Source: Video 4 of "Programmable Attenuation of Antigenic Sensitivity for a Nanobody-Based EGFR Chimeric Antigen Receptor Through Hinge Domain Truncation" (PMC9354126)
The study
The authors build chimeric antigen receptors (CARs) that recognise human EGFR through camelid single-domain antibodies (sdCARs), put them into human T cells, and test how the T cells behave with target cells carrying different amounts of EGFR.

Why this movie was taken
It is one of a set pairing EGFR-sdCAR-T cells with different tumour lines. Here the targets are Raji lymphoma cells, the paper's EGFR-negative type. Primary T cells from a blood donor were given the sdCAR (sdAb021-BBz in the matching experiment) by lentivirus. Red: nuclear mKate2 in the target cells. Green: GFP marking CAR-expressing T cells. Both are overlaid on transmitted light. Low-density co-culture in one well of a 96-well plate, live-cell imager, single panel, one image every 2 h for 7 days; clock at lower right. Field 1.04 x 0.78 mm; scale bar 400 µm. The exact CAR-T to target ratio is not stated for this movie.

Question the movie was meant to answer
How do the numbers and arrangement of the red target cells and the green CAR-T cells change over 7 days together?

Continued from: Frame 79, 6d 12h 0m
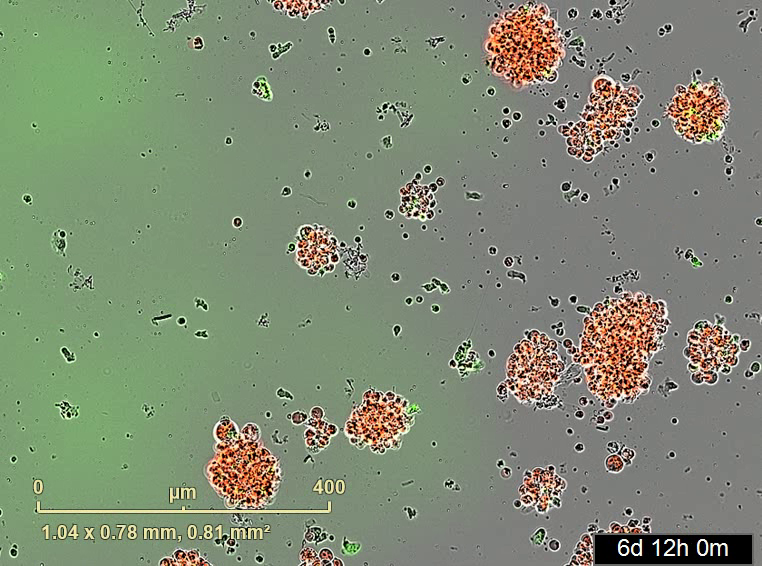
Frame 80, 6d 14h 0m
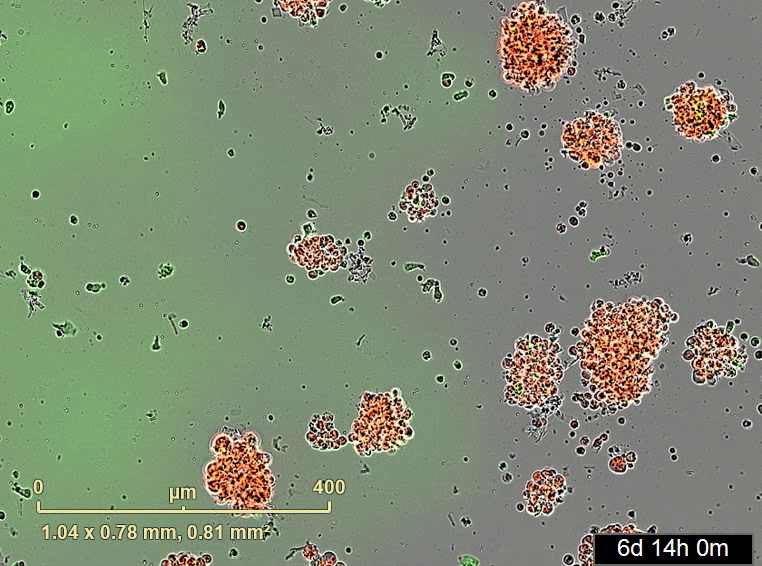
The Raji cells continue to pack into tighter aggregates, and the CAR-T cells enter or leave them without visible clearance. The elongated mass formed by two merging clones becomes a compact ball within two hours with mKate2 still bright. Cell–cell adhesion probably rounds it up. Several small cells left nearby may have been shed or died, or may be unlabelled T cells. A small satellite focus also draws together beside its larger neighbour, but has not clearly fused.

The GFP-positive group in the open near the central clumps leaves its place as a smaller GFP signal appears inside the adjacent Raji clump, less than 100 µm away. Some of its cells probably crawled in and others scattered, since single cells remain in the open; the clump keeps its mKate2. GFP signal at another clump's margin is lost while its targets stay bright, consistent with the T cell detaching.

Of the two swollen Raji cells, one remains mKate2-positive; the other no longer bulges. It may have been drawn in or lysed; faint material nearby does not settle which.

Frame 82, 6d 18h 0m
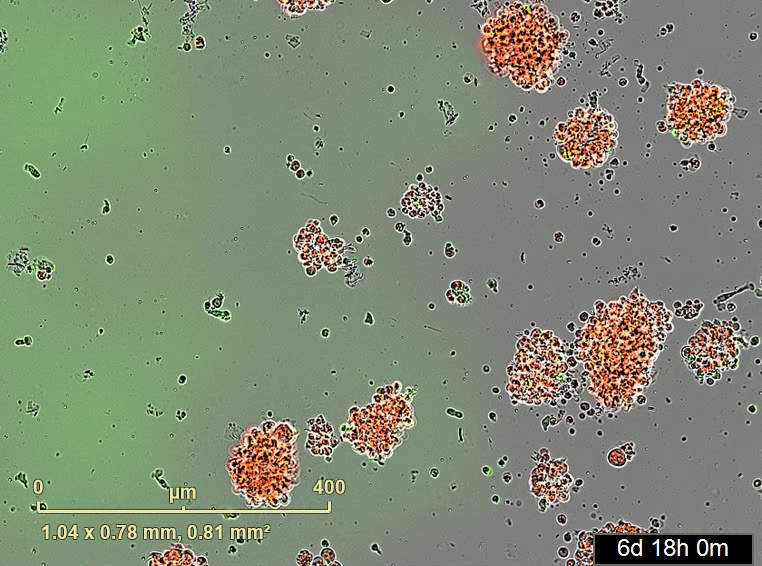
The Raji aggregates persist with bright mKate2, and CAR-T cells keep moving through them without visible clearance. In the clump bearing the swollen Raji cell, GFP-positive cells appear along one flank at 6d 16h and are mostly gone by 6d 18h, while the clump's outline smooths; this looks like brief, tolerated contact. The swollen cell balloons prominently at 6d 16h with mKate2 intact, then no longer bulges. An enlarged mKate2-positive cell is still set into the margin nearby at 6d 18h and there is no ghost, so it was probably drawn in rather than lysed.

The small satellite focus touches its larger neighbour at 6d 16h but separates by 6d 18h as that neighbour elongates, so adhesion between clumps is reversible and contact does not guarantee fusion. GFP-positive cells now sit on both ends of the elongated clump, but whether they pull on it is a guess.

A small mixed focus appears near the centre by 6d 18h, beside where a GFP-positive group had been. Those T cells probably gathered around a few arriving Raji cells, which still carry mKate2.

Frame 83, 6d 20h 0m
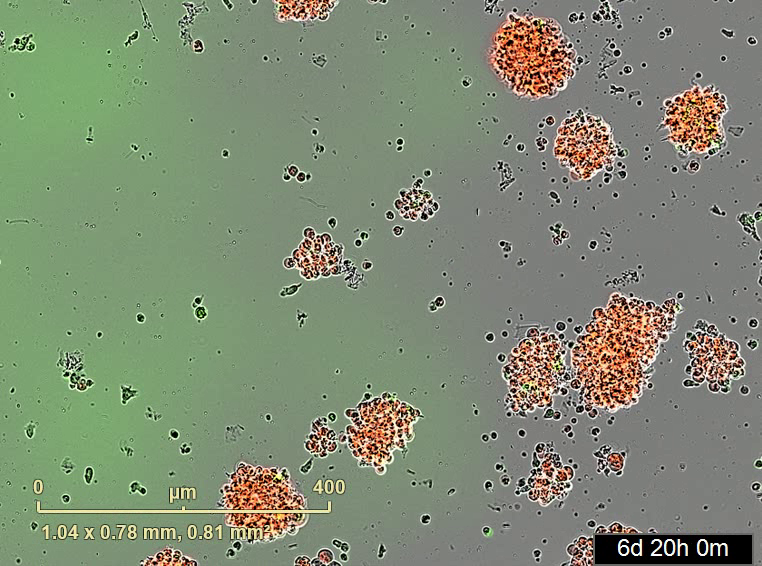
The Raji aggregates stay intact with bright mKate2, but two hours bring displacement and merging. One large clump shifts about 50 µm away from its neighbours while debris beside its former place stays put, so the cells moved as a loosely attached unit. GFP signal now overlaps its mKate2 near one margin, without visible loss of targets. The largest mass takes in the small group that lay at its edge, probably through adhesion.

The elongated clump with GFP-positive cells at both ends becomes rounder as the signal at one end is lost, while a single cell now bridges it to its satellite. Another clump also loses its GFP-positive edge yet stays bright: contact is again tolerated.

The small central mixed focus is gone from its place, with only a doublet nearby; it may have dispersed, drifted or died. On the sparse side, a small cell group probably travelled with its debris patch, so not every such relocation reflects T-cell crawling.

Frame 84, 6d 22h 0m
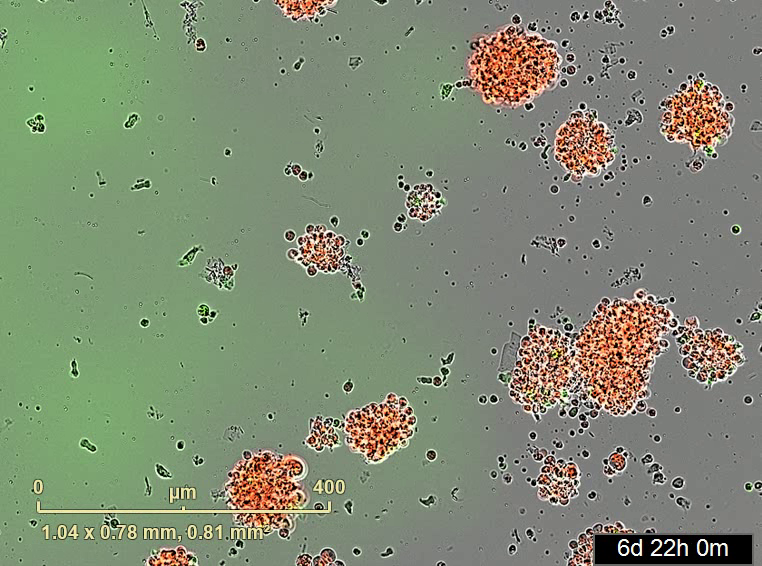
The Raji aggregates keep compacting and remain bright in mKate2 near the end of day 7, so the CAR-T cells still show no visible clearance. Two large neighbours now press together, with small cells packed in the closing gap, and a smaller clump touches the largest mass through a few rounded cells. This looks like adhesion, but not yet fusion. The large clump that shifted earlier slides about 15 µm back toward its former place, while the rounded clump on the other side of the field moves about 30 µm, so both are only loosely attached.

GFP signal in one compact clump is now sparser inside, with a GFP-positive cell at its outer margin. A T cell may be leaving, though overlap in depth makes this uncertain; its targets persist.

Raji cells at the edge of the shifted clump bulge prominently while retaining mKate2. Enlarged cells were already set into this clump's margin, so they look stressed or unusually large and re-exposed as the clump reshapes, rather than lysed. GFP signal near that margin is lost by then, so a T-cell role is possible but unproven. A loose foursome in the open is gone from its place; dispersal, drift or death could explain it.

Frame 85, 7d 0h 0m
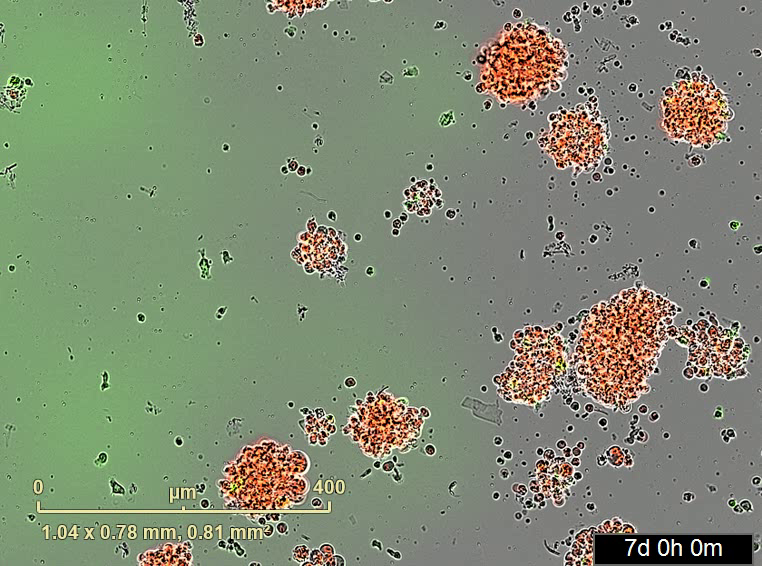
The Raji aggregates reach day 7 bright in mKate2 and still shifting. The two large neighbours that pressed together have parted again, leaving small cells and debris in the gap, so their contact had not matured into fusion. The smaller of the two becomes narrower and two-lobed, and a loose flake beside it is displaced too, so fluid movement may have helped. A smaller clump nearby loosens into more separate cells yet keeps mKate2 nuclei.

CAR-T cells keep redistributing: GFP signal now concentrates at that two-lobed clump's inner edge, and a new patch overlaps the clump with the ballooned Raji cells, which remain mKate2-positive. Neither clump visibly loses its targets.

Across the week, a few dozen mostly single Raji cells became large, dense aggregates covering roughly nine times the mKate2-positive area, an underestimate of cell number because they pile up in depth. CAR-T cells expanded until about 2d 12h, then declined to under a third of their peak GFP-positive area. This fits an unengaged EGFR receptor. Local losses, including one Raji cell that lysed after days wrapped by T cells, leave some background killing possible, and the movie alone, without EGFR-positive targets, cannot prove antigen specificity.

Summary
T cells carrying an EGFR-directed CAR share the well with Raji lymphoma cells that lack its antigen, so the receptor should have nothing to bind. The Raji cells start as a few dozen mostly single mKate2-positive cells (0d 0h). By 0d 22h some have become pairs and triplets, which fits division with daughters adhering. By 4d 2h they form clones of many nuclei, and from about day 3 neighbouring clones also merge. By 5d 12h these are broad masses, which keep widening, merging and shifting and stay bright at 7d 0h, when mKate2-positive area is roughly nine times the start. GFP-positive families expand from about 0d 12h, largely away from Raji cells; GFP-positive area peaks near 2d 12h at about ten times the start, then falls as they disperse. From about 3d 18h GFP-positive cells gather on several Raji clones, move in and out of them, and clear no large aggregate. Losses are local: small foci disappear, sometimes by drifting, and a few swollen cells fade from 4d 18h or earlier. The most economical reading is that, without EGFR, the CAR delivers too little signal for sustained expansion or effective killing.

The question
The movie answers this clearly in direction, though not in exact numbers. Raji cells increase greatly and change from scattered singles (0d 0h) to clones (4d 2h) to large, dense aggregates (5d 12h to 7d 0h). CAR-T cells rise until about 2d 12h, then decline and stay sparse, some roaming alone and some lodged on or in Raji clumps. Aggregate depth, cells crossing the field edges and uneven GFP background prevent true counts. As for specificity, this movie alone gives partial support, and the paper's companion movies strengthen it. With SKOV3 cells the CAR-T cells expand about fifteenfold in GFP area and mKate2 falls to under 2 per cent of its start; with Ramos, another B lymphoma, targets grow about fivefold and GFP rises and falls as here. With mock T cells SKOV3 keeps growing. Raji with mock T cells or alone is not shown, so slight growth inhibition could go unnoticed.

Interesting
First, GFP-positive families grew without visible Raji contact (0d 12h to about 2d 12h). This could be residual activation from manufacture or tonic CAR signalling. I am moderately confident that division contributed, since single cells were seen to become pairs. Culturing CAR-T and mock-transduced cells alone with a dye-dilution label would separate these causes.

Second, CAR-T cells repeatedly gathered on Raji clones and left again while mKate2 persisted (3d 18h onward; 5d 12h, 6d 14h). In other work even antigen-bearing B-cell targets survive most first contacts with a cytotoxic T cell (PMC8410835), so one survival says little; hours to days of it say more. The cause of the contacts is not clear: integrin adhesion, chemokines or weak alloreactivity are candidates. Blocking LFA-1 or chemokine receptors, using autologous B-cell targets, and imaging calcium in the T cells would test them.

Third, some Raji cells ballooned and faded (4d 18h, 5d 18h, 6d 4h), suggesting lysis, while others kept mKate2 to 7d 0h. The one at 6d 4h is probably the enlarged cell that GFP-positive cells had wrapped for days until 5d 20h, the best candidate for background killing; yet another large cell touched by a GFP-positive cell from 3d 18h survived to the end, and the first two balloons had no GFP-positive cells around them. Crowding stress, failed cytokinesis or T-cell attack could explain this; my confidence in any one is low. Raji-only wells, a membrane-impermeant dye, caspase reporters and DNA-content measurement would help.

